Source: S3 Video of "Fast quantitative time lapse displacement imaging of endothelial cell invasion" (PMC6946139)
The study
The authors combine light-sheet microscopy (SPIM) with image registration to follow how human umbilical vein endothelial cells (HUVECs), sprouting from a seeded cell layer into a 1.5 mg/ml collagen gel with the pro-angiogenic factor S1P, deform the gel.

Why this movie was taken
To map gel displacement around several neighbouring sprouts at once. It is a computed 3D rendering, not raw fluorescence. The white surface is the segmented LifeAct-GFP (F-actin) signal of the cell layer and sprouts; flat grey faces appear to be where the volume is cut. Arrows (downsampled) are gel displacements computed from embedded red fluorescent beads; arrow size and colour give magnitude (colour bar 0 to 6, presumably µm; values below 0.2 µm hidden). Displacements are absolute: each time point is compared with a fixed reference stack from the end of the experiment. Cytochalasin D, which disrupts actin, was added at 135 min according to the matching figure. One stack per minute; printed clock 00:00 to 04:14 (h:min). Volume shown about 190 x 190 x 170 µm.

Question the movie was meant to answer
How large are the gel displacements around the sprouts and cell layer, which way do they point, and how do they vary across space and time?

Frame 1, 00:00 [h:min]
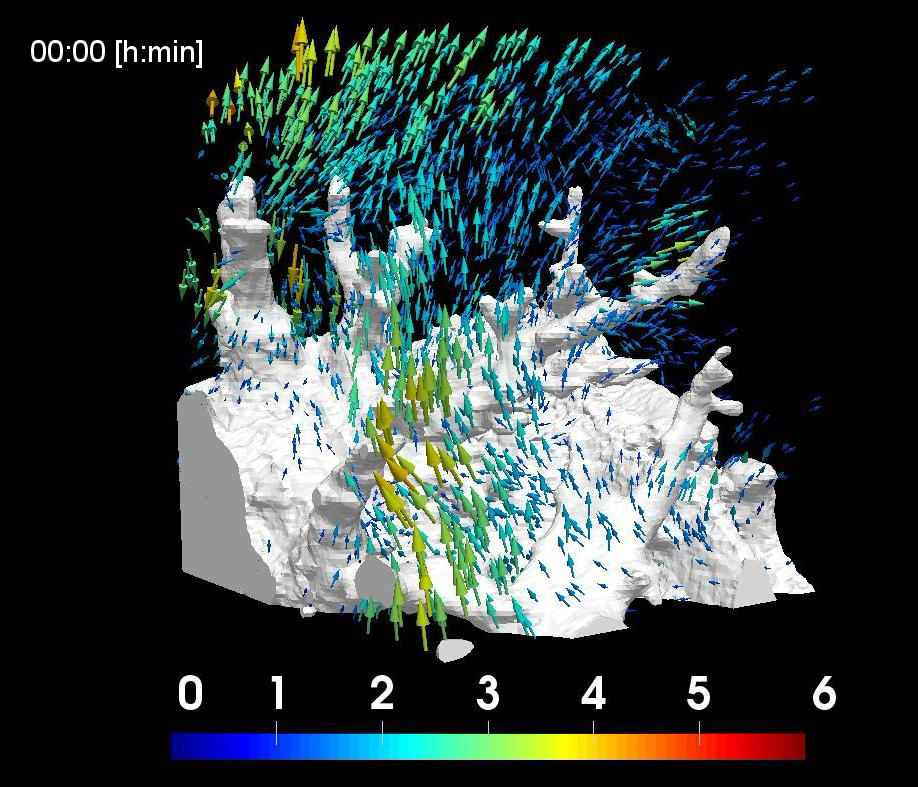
Human endothelial cells are invading collagen from a seeded layer, much as they would leave a vessel wall in angiogenesis. S1P promotes this invasion. Sprouting cells extend actin-rich protrusions, grip collagen fibres through integrins and pull with actomyosin, while followers keep the sprout connected to the layer; the gel deforms under these forces. The LifeAct surface shows several sprouts at different stages: a thick column, slender and forked ones, a long oblique one and short buds.

The experiment compares the gel under active cells with a reference taken at the end, after cytochalasin D (due at 135 min) has disrupted actin. Displacement therefore reports how far the gel sits from that later state, not its current speed or the force itself.

The gel is already displaced, commonly by 1–3 µm and locally by about 4. Beside the thick sprout, gel is displaced back toward the layer, as expected if that sprout pulls inward. Beyond the tips, and over the central layer, most arrows instead point outward, away from the layer. That could reflect pushing or bulging by the cells, but such a broad, coherent field could also include slow gel drift or swelling relative to the late reference. Its response to actin loss should help separate these.

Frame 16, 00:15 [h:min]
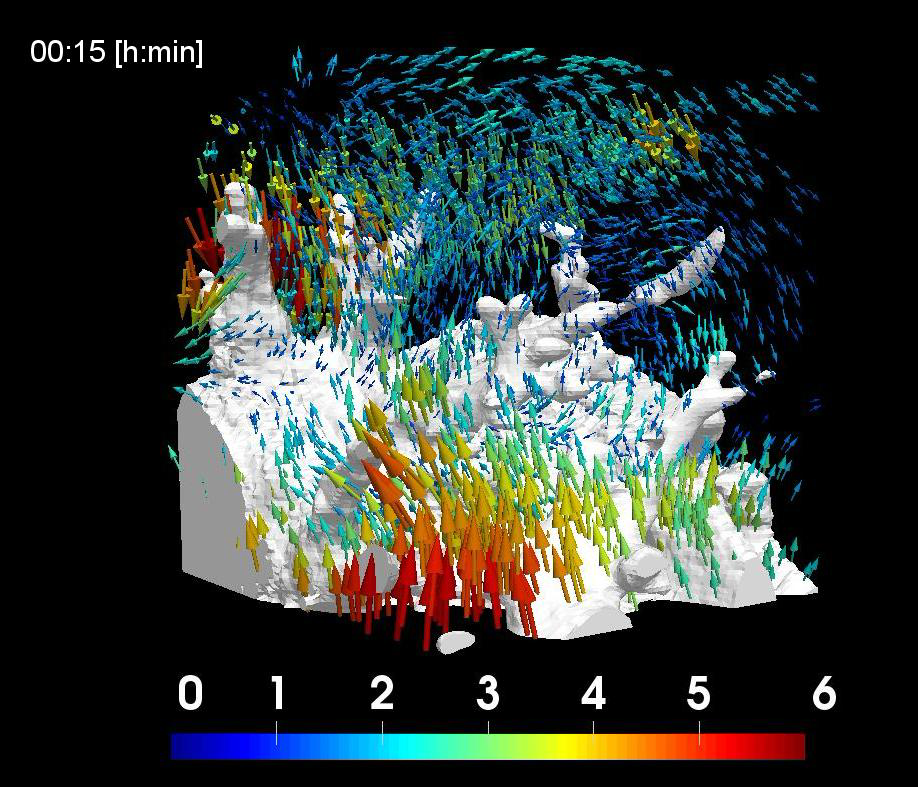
The sprouts are probably pulling harder on the collagen, with the layer behind them under load too. Over the first 14 minutes, inward displacement beside the thick sprout climbs from about 3–4 to about 5, the outward field beyond its tip weakens, and outward displacement at the layer's near edge rises to about 4–5.

At 00:15 the field changes in one step: gel around the neighbouring tips now points largely toward the layer, and the near edge exceeds 5. The cells change abruptly as well. Their surface alters between these two consecutive stacks about as much as it normally does in eight minutes, without shifting as a whole, so the recording was probably interrupted. The step is then best read as loading that went unrecorded for several minutes, not a one-minute contraction; disturbance of the gel during the pause is also possible.

Gel converging from both ends is what a contractile sprout would produce, drawing matrix in at its tip and lifting its base. Rigid drift would shift everything the same way, so it cannot explain this alone, and the reversal weakens my earlier swelling or slow-drift reading.

Meanwhile paired buds near the layer's centre thicken, and the side sprout's thin protrusions are remodelled, consistent with rapid actin turnover.

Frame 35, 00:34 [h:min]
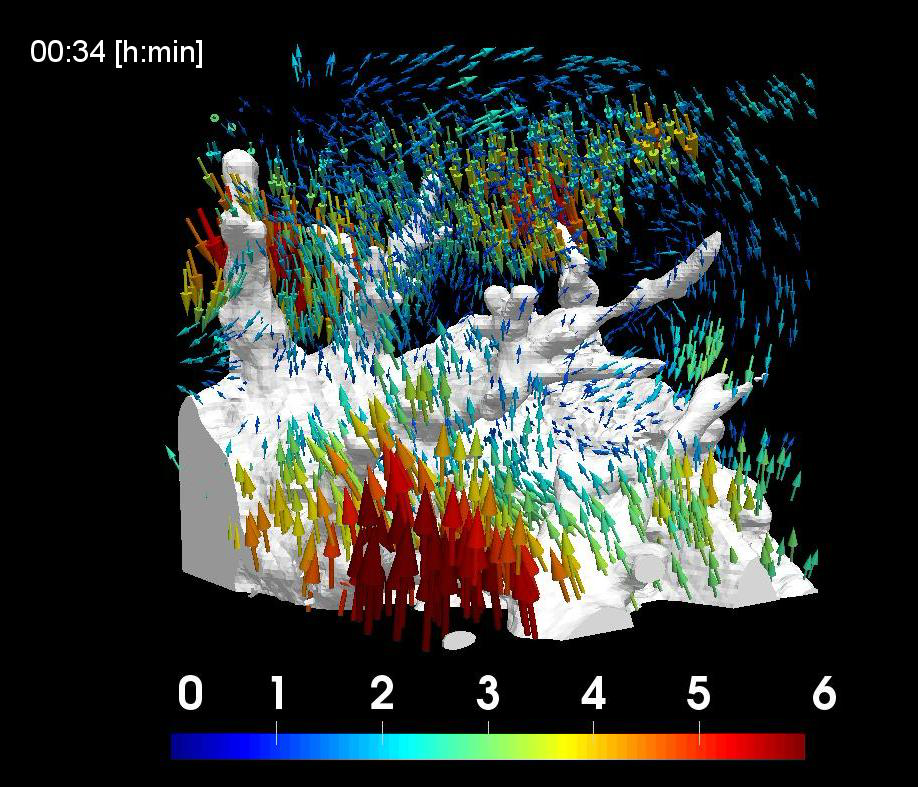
The sprouts are now redistributing their pull rather than all pulling harder. Beyond the upright sprout next to the long oblique one, inward gel displacement climbs steadily from about 2–3 to 5 as that sprout's tip narrows to a point, so its leading cell is probably strengthening adhesions and contracting against the fibres. The forked side sprout extends a thin process, and gel near its tip moves further inward. The slender sprout near the thick column instead shortens and bends, yet gel at its surface stays displaced by more than 4, so it has probably shortened under tension without losing its grip.

The thick sprout lengthens and slims, gradually from about 00:20, and displacement at its tip eases while its strongest displacement stays along its flanks, so the new tip has probably not loaded the matrix yet.

At the layer's near edge, displacement reaches about 6 by 00:24 while the neighbouring stretch weakens. Such gradual, local changes with opposite signs favour cell forces over drift, though they don't explain the earlier step.

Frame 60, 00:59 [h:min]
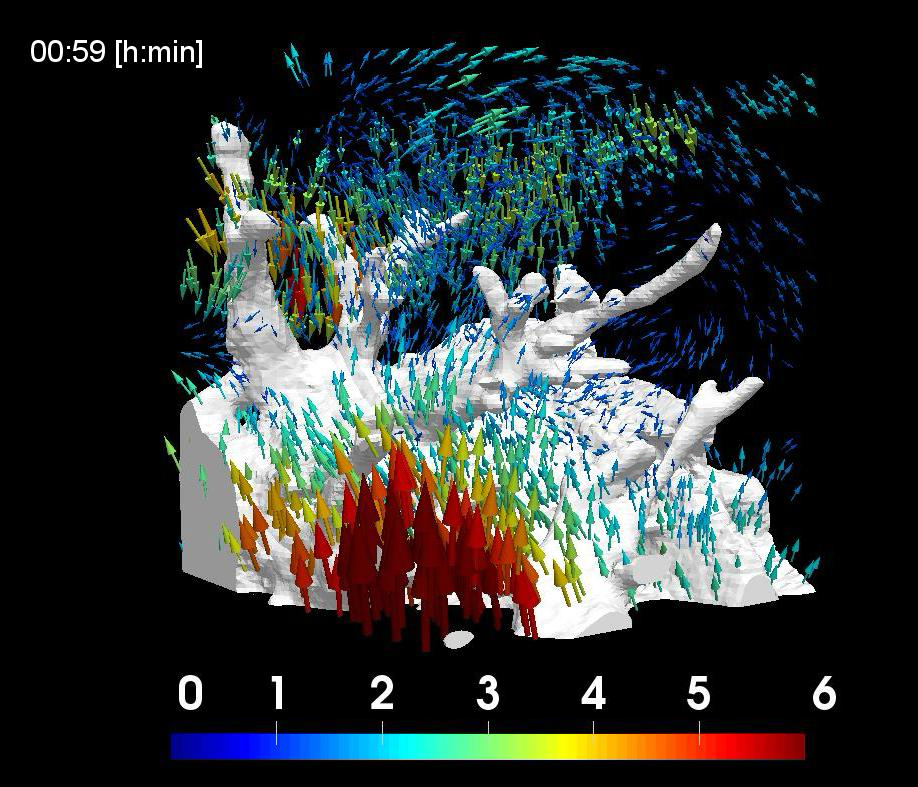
Several sprouts now let the gel go, well before cytochalasin D is due, so this relaxation probably comes from the cells' own adhesion turnover or falling contractility. Near the forked side sprout's tip, inward displacement of about 2–3 nearly vanishes between 00:38 and 00:42. The sprout does not shorten, suggesting lost grip or tension rather than collapse. The upright sprout beside the oblique one releases more gradually: gel beyond it falls from about 5 to 3, mostly after 00:46, as its pointed tip becomes blunt and short. Its earlier strengthening was therefore temporary.

Around and beyond the slender sprout, inward displacement rises within about 4 minutes to 3–4 and subsides by 00:51. The layer's near edge, including a short column rising from it, is displaced more strongly the opposite way and falls back over the same period, as one contractile pulse loading both ends would produce. Gel around the oblique sprout barely moves at its onset, so the change is local, although coupled gel movement or a local registration error remains possible.

The thick sprout lengthens while displacement at its flanks eases, and one central bud elongates amid displacements of about 1–2, so protrusion here does not require strong local pulling. At the thick sprout's base, a small gap opens in the LifeAct surface at about 00:45 and persists: cells may be parting or thinning there, or F-actin may have dropped below the segmentation threshold.

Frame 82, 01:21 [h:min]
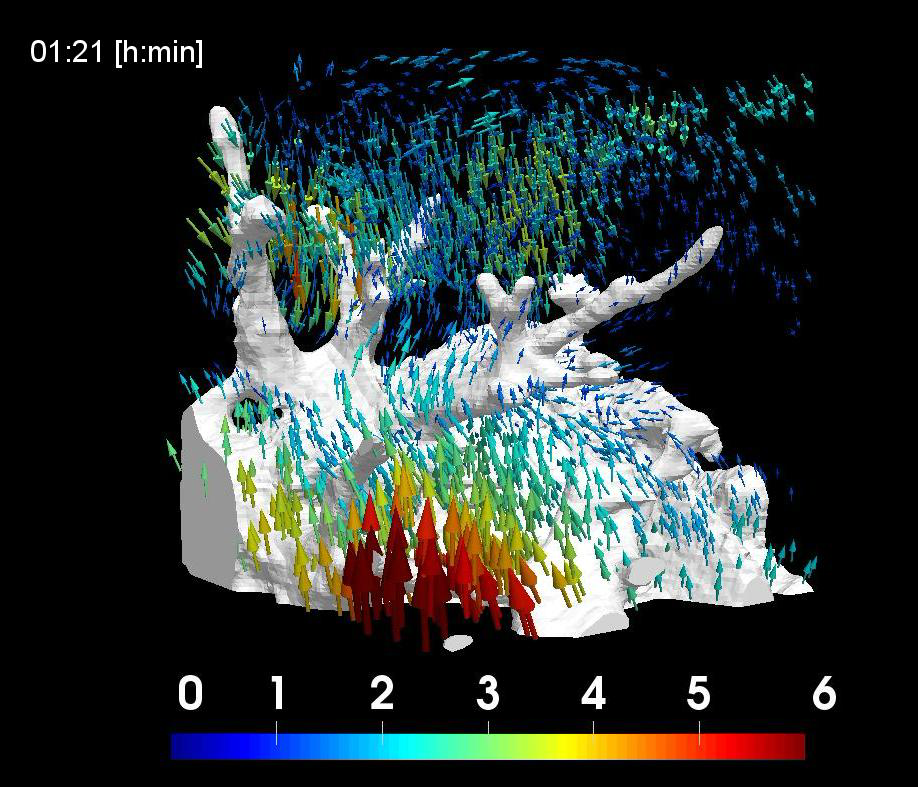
The forked side sprout pulls on the gel once more, then lets go and retracts into the layer. By 01:06 its longer arm is withdrawing. As it shortens, gel beyond its tip moves inward by about 2 while gel near its base is displaced away from the layer, so gel converges from both ends as if the sprout contracted while still anchored. The tip displacement fades by 01:14, and by 01:21 only a blunt stub remains. This order suggests that actomyosin tension shortened it until the tip's adhesions gave way. Its earlier loss of displacement without shortening was therefore probably partial release, with some grip left.

The upright sprout beside the oblique one also finishes collapsing: by about 01:06 it is only a low stub. The two-armed structure next to it at 01:21 is the pair of central buds, which have lengthened. The oblique sprout keeps its length, so single sprouts are failing while neighbours persist or grow.

Between the thick and slender sprouts, inward displacement eases from about 5 to 4, and the near-edge peak narrows, consistent with a shared fall in tension. The gap at the thick sprout's base widens.

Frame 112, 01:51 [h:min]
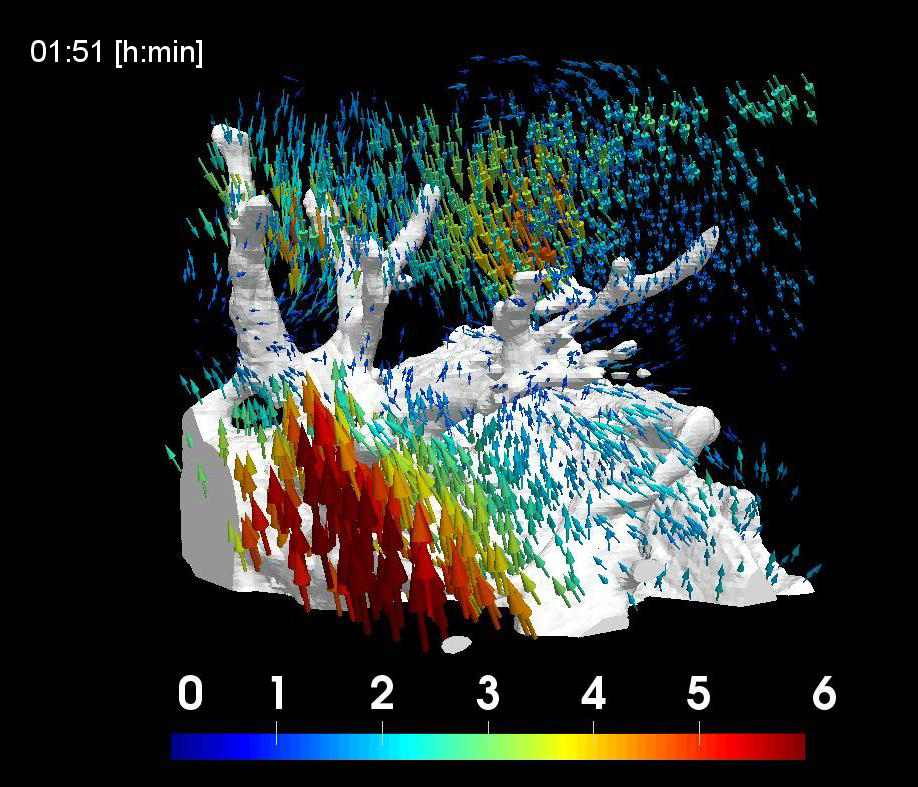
The cells shift their load to two sites, still before cytochalasin D is due. Inward gel displacement near the base of the oblique sprout climbs gradually from about 3 to 4–5. It centres on the low stub left by the collapsed upright sprout, where displacement at the cell surface reaches about 3–4, so that cell probably kept or rebuilt adhesions and is contracting again without a long protrusion. The central buds alongside lose one of their two arms by 01:36, leaving a single finger, yet displacement on the finger itself stays low, about 1, so it is growing beside the loaded gel rather than pulling it.

At the layer's near edge, displacement above 5 spreads along the near-side column toward the bases of the thick and slender sprouts, mostly between 01:44 and 01:50. Cells there may be contracting as a group and hauling the base forward; the change is confined to that region, which fits local force or gel slip better than misalignment of the whole stack. Inward displacement between those sprouts does not rise with it, so my earlier idea of one pulse loading both ends does not hold here.

The thick sprout's tip shortens around 01:31, then regrows, while the slender sprout's side branch thickens. Thin processes beneath the oblique sprout extend, then fragment, probably as F-actin falls below the segmentation threshold.

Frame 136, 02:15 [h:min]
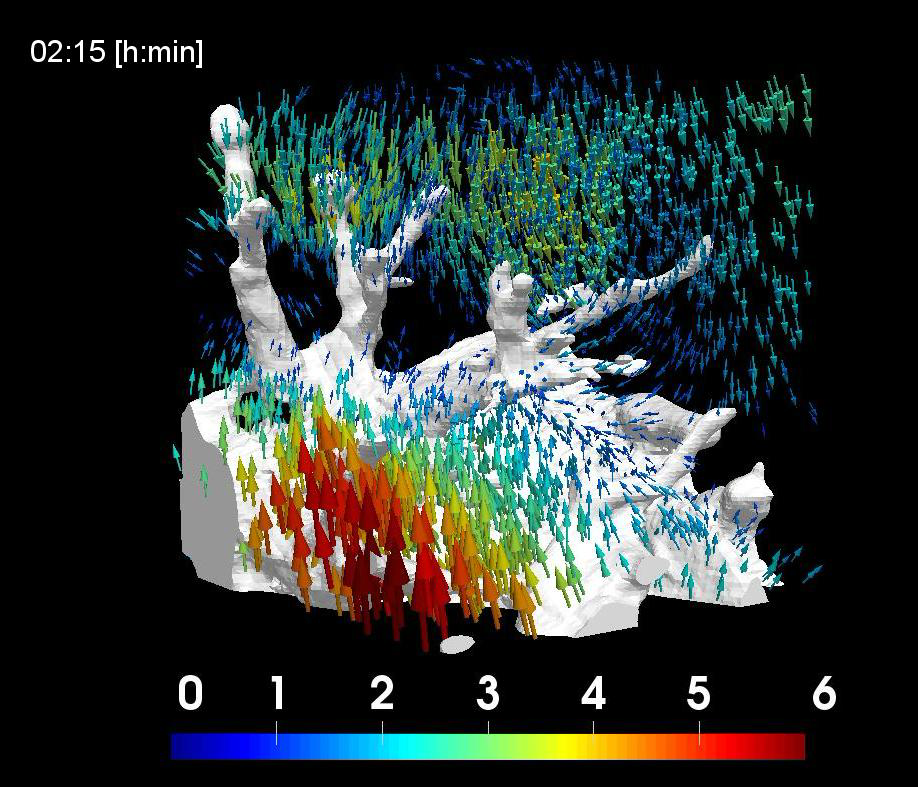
The cells relax their hold on the gel at both loaded sites before actin is disrupted. From 01:55 to 02:11, outward displacement at the layer's near edge falls from widely above 5 to mostly 3–5, and inward displacement around the old upright sprout's stub drops from 4–5 to about 2–3. As that gel relaxes, the finger of the central buds lengthens into a slender tip with a separate LifeAct piece ahead, probably joined by a process too thin to segment.

Invasion continues on the far side: the stub of the forked sprout puts out a fresh finger by about 01:55, its second attempt, and a neighbouring bud swells to a small point. The slender sprout is also slowly lengthening again.

At 02:15, when cytochalasin D is due, displacement is suddenly higher at both sites and in gel far from the sprouts. The cell surface changes in the same step by as much as it normally does in about fifteen to twenty minutes: the central finger is abruptly short and two-lobed. Recording was therefore probably interrupted, most simply to add the drug. The rebound may be renewed contraction during that pause or disturbance of the gel by handling; the movie cannot time it or separate the two.

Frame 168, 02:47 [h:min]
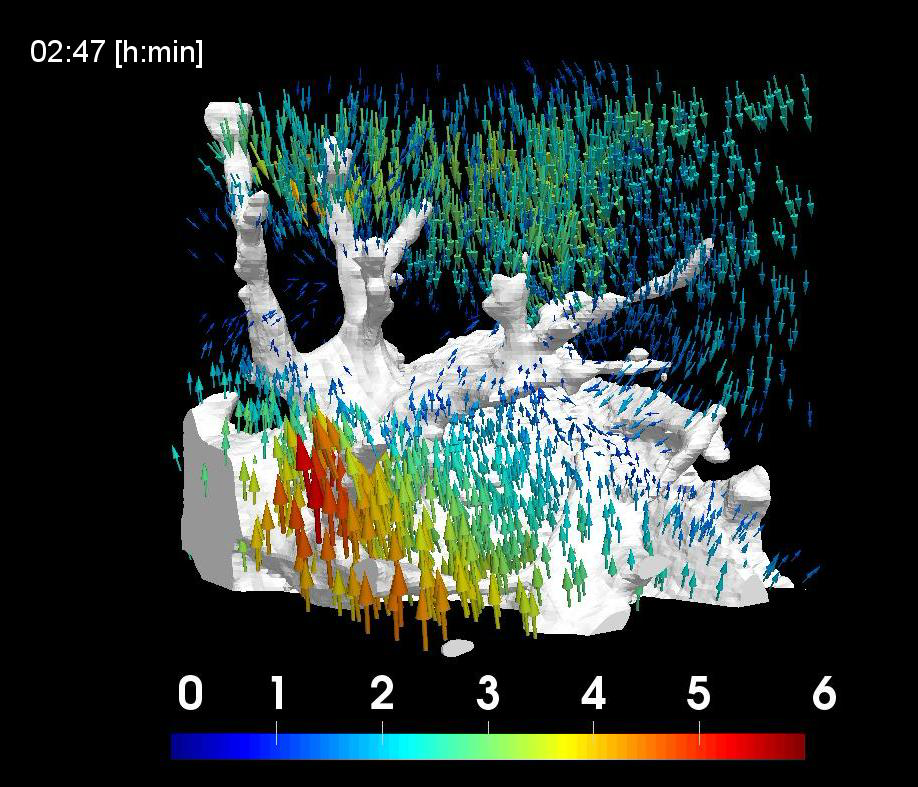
The layer is losing its hold on the gel, as expected if cytochalasin D is reaching its cells, capping actin filament ends and depriving actomyosin of a network to pull on. Displacement at the near edge stays above 5 until about 02:26, then falls to mostly 4–5 by 02:42, with the highest values remaining on the near-side column. The plateau could reflect drug entry and gradual filament loss, but the true lag is unknown if recording paused around the addition. Because displacement holds for 11 minutes, the 02:15 rebound was not a one-frame error.

Release is uneven. Inward displacement near the oblique sprout's base loses its local peak near 4 but spreads as a broad field of 2–3, and between the thick and slender sprouts it locally rises to about 4–5. Deeper cells may still be contracting, or the gel may be redistributing strain.

The sprouts have not collapsed; the slender one is growing. Its tip advances steadily into the gel, much further than the slight gel relaxation around it could carry it, and the thick sprout reaches the top of the imaged volume. The central buds still change tip shape. Substantial F-actin and protrusive activity therefore remain. The gap at the thick sprout's base widens into an open notch, consistent with thinning actin or cells parting.

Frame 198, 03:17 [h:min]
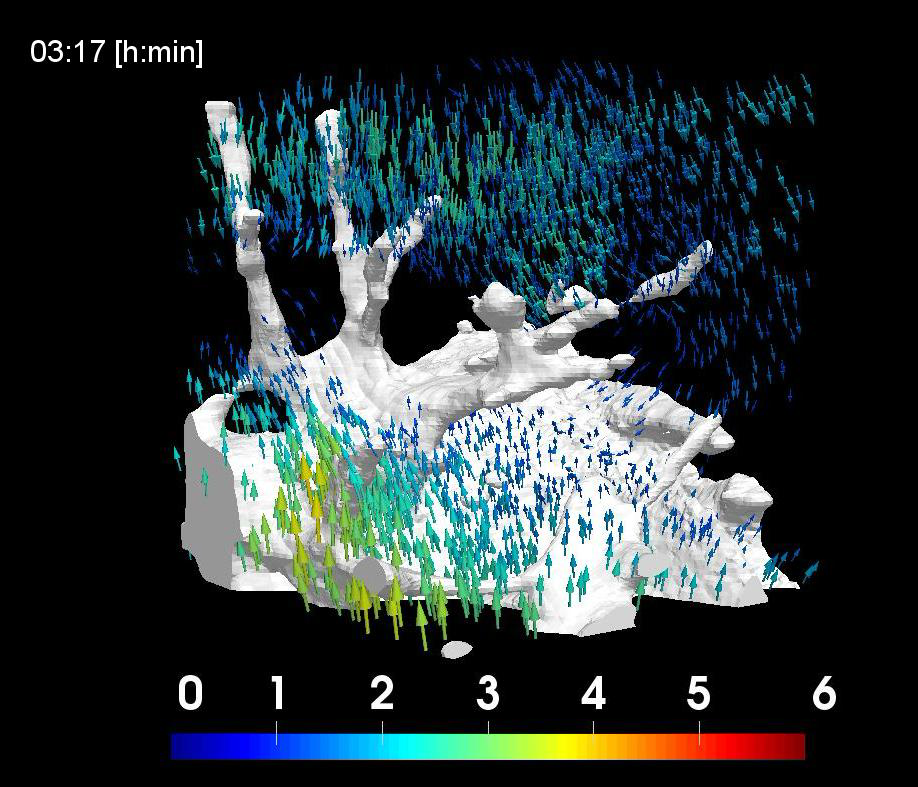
The cells and gel are unloading as a whole: at both ends of the sprouts, the collagen returns toward its later state, as expected if cytochalasin D leaves actomyosin less network to pull on. The near-edge peak still exceeds 5 at 02:52, then falls to about 3–4, mostly after 03:02. Inward displacement between the thick and slender sprouts also subsides, from 4–5 to about 2, so the earlier local rise was temporary. Shrinkage of these opposed displacements favours released contraction over rigid drift, although displacement must approach zero near the reference time anyway.

Force falls while shape persists or even extends. The slender sprout keeps lengthening toward the top of the imaged volume as the pull around it drops from about 3 to 2–2.5. Either protrusion needs less intact actin than traction does, or a relaxing sprout stretches out once its tension is gone. The central buds narrow to a slender point by 03:07, then round into a knob, so their remaining actin still remodels. The oblique sprout's surface breaks midway at 03:17, probably from local F-actin loss, since its far piece stays in place.

A LifeAct bridge again encloses the gap at the thick sprout's base, so its opening was not progressive cell separation.

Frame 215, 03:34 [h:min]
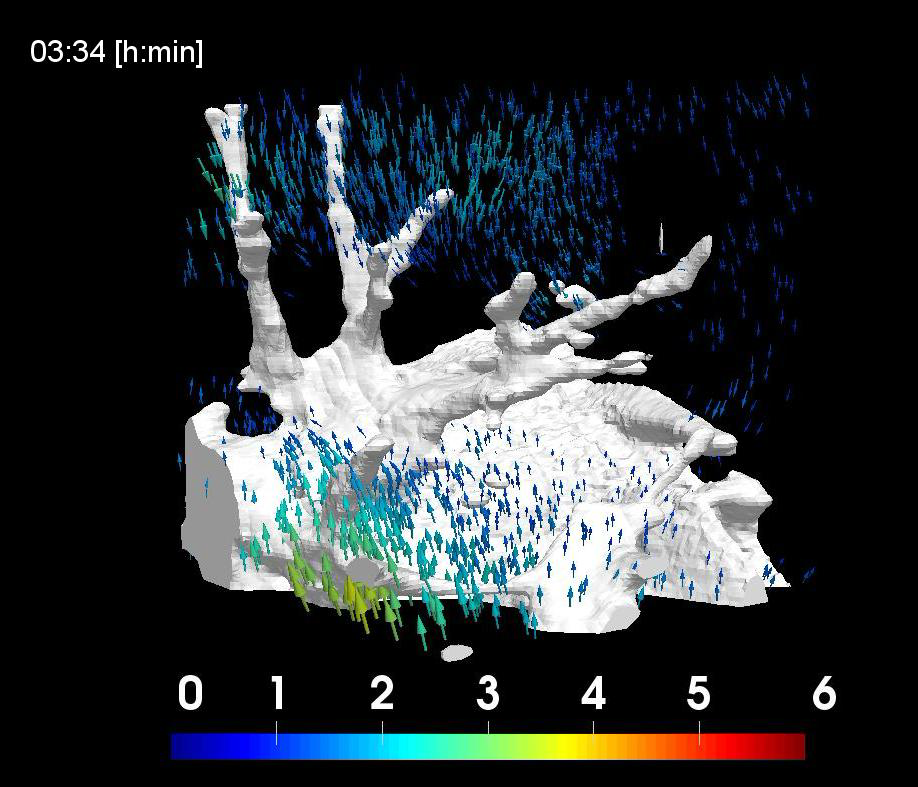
The cells keep releasing the collagen, but they can still build protrusions. Inward displacement beyond the slender sprout and the central buds declines gradually from about 2–3 to 1–2, and near the oblique sprout much of it drops below the display cutoff. The layer's near-edge peak shrinks to a patch of about 3–3.5 around the base of the near-side column, so the last large displacement lies there rather than at the taller sprouts.

The thick sprout is the exception. From about 03:26, gel beside its upper part is drawn inward slightly more, to about 2–2.5, and it shows two lobes by 03:34. That cell may retain some contractility, though uneven gel recoil could contribute. The sprout is cut off by the top of the imaged volume, and the slender sprout has now reached that limit too, so neither true tip can be judged any longer.

The central buds' knob shrinks, then extends into a finger after 03:28 without a matching rise in gel pull: probably enough polymerization persists to extend it without a strongly loaded network. The oblique sprout's surface rejoins, so its break was a temporary dip in LifeAct signal, not severing.

